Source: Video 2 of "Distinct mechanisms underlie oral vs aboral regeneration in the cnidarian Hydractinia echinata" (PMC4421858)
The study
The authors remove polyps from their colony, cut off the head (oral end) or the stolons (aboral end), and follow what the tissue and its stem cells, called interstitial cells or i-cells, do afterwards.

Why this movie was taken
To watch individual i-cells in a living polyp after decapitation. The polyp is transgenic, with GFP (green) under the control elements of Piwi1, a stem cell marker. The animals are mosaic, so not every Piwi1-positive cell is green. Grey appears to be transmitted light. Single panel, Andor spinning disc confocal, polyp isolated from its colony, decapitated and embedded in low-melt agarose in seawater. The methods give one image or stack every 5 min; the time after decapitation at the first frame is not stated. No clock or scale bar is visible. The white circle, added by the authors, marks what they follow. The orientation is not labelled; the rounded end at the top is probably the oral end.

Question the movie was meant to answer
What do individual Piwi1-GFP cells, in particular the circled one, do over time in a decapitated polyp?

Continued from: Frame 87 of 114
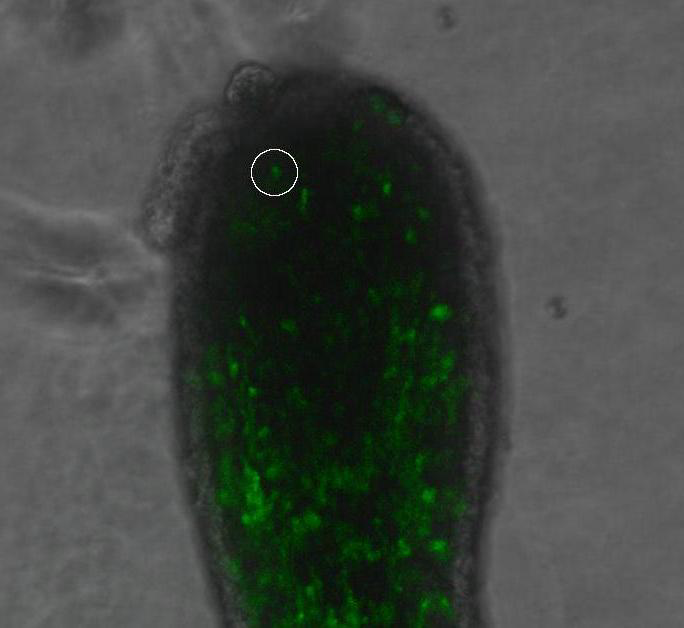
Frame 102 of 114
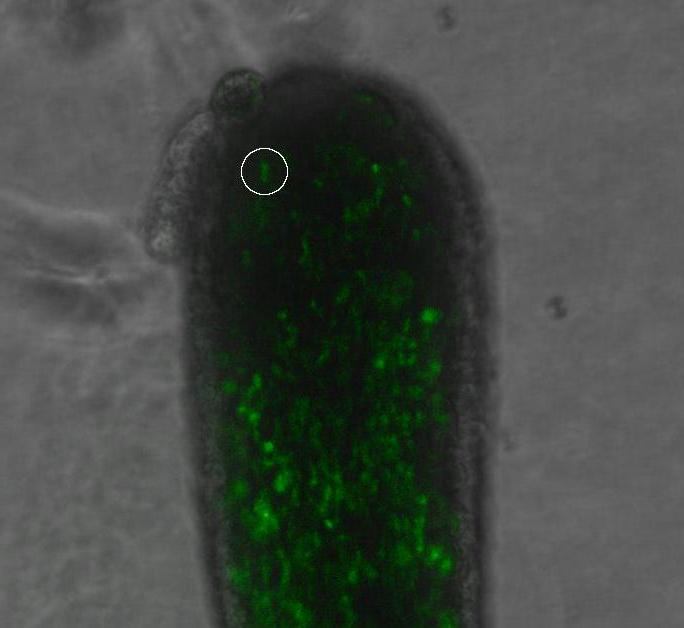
The circled Piwi1-GFP cell remains stalled near the tip through these 75 minutes at the stated rate, swaying with the body wall. Over the first 40 minutes it seems to gain up to two cell diameters on the bright flank cell, but nearly all of this vanishes within about 15 minutes as the column shifts, so wall strain explains it best. A bright cell across the column, if it is the same one throughout, even draws level with it. The circled cell fades, returns as a spot and ends as an axial streak without dividing, so that elongation does not coincide with travel.

The possible daughter parts from it. For about 45 minutes it holds its place against the flank cell, as a streak three to five diameters behind the circled cell. Then it drops back and ends about eight diameters behind. It may have crawled aborally, or another cell may have replaced it in focus. Either way, separation hours after the split does not count against division, because sister cells need not stay together; it only makes the later lineage less certain.

Mid-column GFP cells appear when the upper column slims, thin out when it bulges, then refill, again favouring wall deformation and focus over mass migration.

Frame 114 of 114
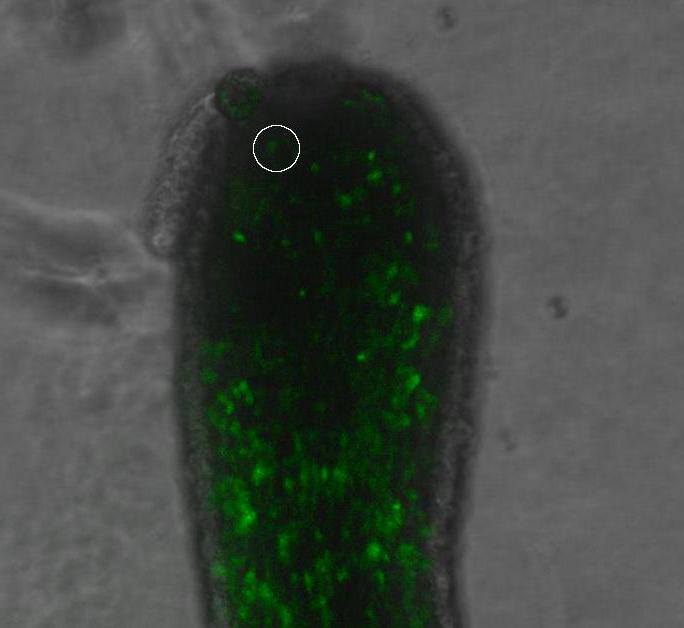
The circled Piwi1-GFP cell probably makes a last small advance, ending nearer the tip. Over this hour at the stated rate it gains one to two cell diameters on the bright flank cells, mostly in two short spells, but less on the cells across the column. Local wall strain could therefore account for part of it. The cell fades from an axial streak to a faint spot, most likely from loss of focus, since the crowd has dimmed little, and it does not divide again. A streak that may be its daughter drops farther behind.

The mid-column GFP cells thin abruptly as the upper wall bulges and the lower column narrows, again fitting epitheliomuscular contraction.

Over about 9.5 hours, the clearest event is one cell leaving the crowd and travelling orally in early bursts, then dividing, very probably, about half way through, after which the circled daughter makes a further run. Most labelled cells stay below, and I see no clear new tentacles. That absence is unsurprising: in the related H. symbiolongicarpus, tentacle buds are reported by 48 hours after decapitation and a functional head by about 72 (PMC9449814). The movie shows that a Piwi1-GFP cell can move toward the wound and multiply on the way, but not what guides it or what it becomes.

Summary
Decapitated *Hydractinia* polyps must rebuild a head from cells already near the cut, from cells arriving from the lower column, or from both. Here the wound already looks closed at the start, and Piwi1-GFP cells crowd the column below the tip. Contractions of the body wall, probably by epitheliomuscular cells acting on gastric fluid, repeatedly move these cells and shift them in and out of focus.

Against that motion, the circled cell leaves the crowd. It overtakes a bright flank cell at about 40 minutes (frames 8–9, at 5 min per frame) and keeps advancing, about one cell diameter per frame, until about 80 minutes (frame 17). It pauses, makes a second burst at about 1 h 50 min to 2 h (frames 23–25), and stalls. It rounds up for about half an hour and very probably divides at about 4 h 40 min (frames 56–58). The circle then follows the oral daughter, which makes a further run of about four diameters at about 5 h 45 min to 6 h 10 min (frames 70–75). By 9 h 25 min it lies about a quarter as far from the tip as the original cell did at the start, although the flank-to-tip distance has hardly changed if I have matched the flank cells correctly. Most of the crowd stays below, and no clear new tentacles form.

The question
The movie answers it in large part. A Piwi1-GFP cell can migrate toward the presumed oral end: the circled cell starts slightly aboral to the nearby flank cell (frame 1), lies well oral to it by frame 25, and is farther ahead in frames 75 and 114. Frames 8–25 show the active travel best.

Such a cell can probably also divide on the way. In frames 56–58 a round body becomes two lobes and then two spots, each with nearly half of the GFP signal. What the daughters do later is less certain. The aboral one dims and probably moves up beside its sister, but an older faint neighbour lies in the same place, and the best-matching streak later falls behind.

The movie does not show the cells' fate or guidance cue, and there is no uncut polyp for comparison. The study's other movie also has a circled cell that ends closer to the tip, so this one is not unique, but two chosen cells do not show how typical it is. Where the cell fades I rely on the authors' circle, which is probably misplaced in frame 41.

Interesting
1. The circled cell moves in bursts, often as a streak or with a faint process, and stalls as a compact body. This could be a cycle of protrusion, traction and rounding. I am confident of the bursts but less sure of the shape cycle, because focus changes form and a late streak did not travel. Faster volumetric imaging with a membrane or actin reporter and an epithelial reference marker would test it.

2. The cell very probably divides during a stall, and the circled daughter later travels again, which would let migrating i-cells multiply before reaching the wound. Work on fixed *Hydractinia* polyps likewise finds proliferating cells moving orally to a proliferative blastema (PMC6067865). My confidence is fairly high for the split and low for the later lineage of the second daughter. A histone reporter with Piwi1-GFP, or photoconversion of single cells, could establish both.

3. Distinct GFP cells near the tip fall in number through the middle of the movie and rise again after about 5 h 50 min (frame 71), but only to about their starting level. The rise begins abruptly as the polyp re-extends, so rolling and focus explain it at least as well as new arrivals, and a projection at the tip held GFP from the first frame. My confidence that more cells arrived is low. Photoconverting the lower crowd, with Piwi1 staining and unlabelled controls, would distinguish arrival from refocusing.

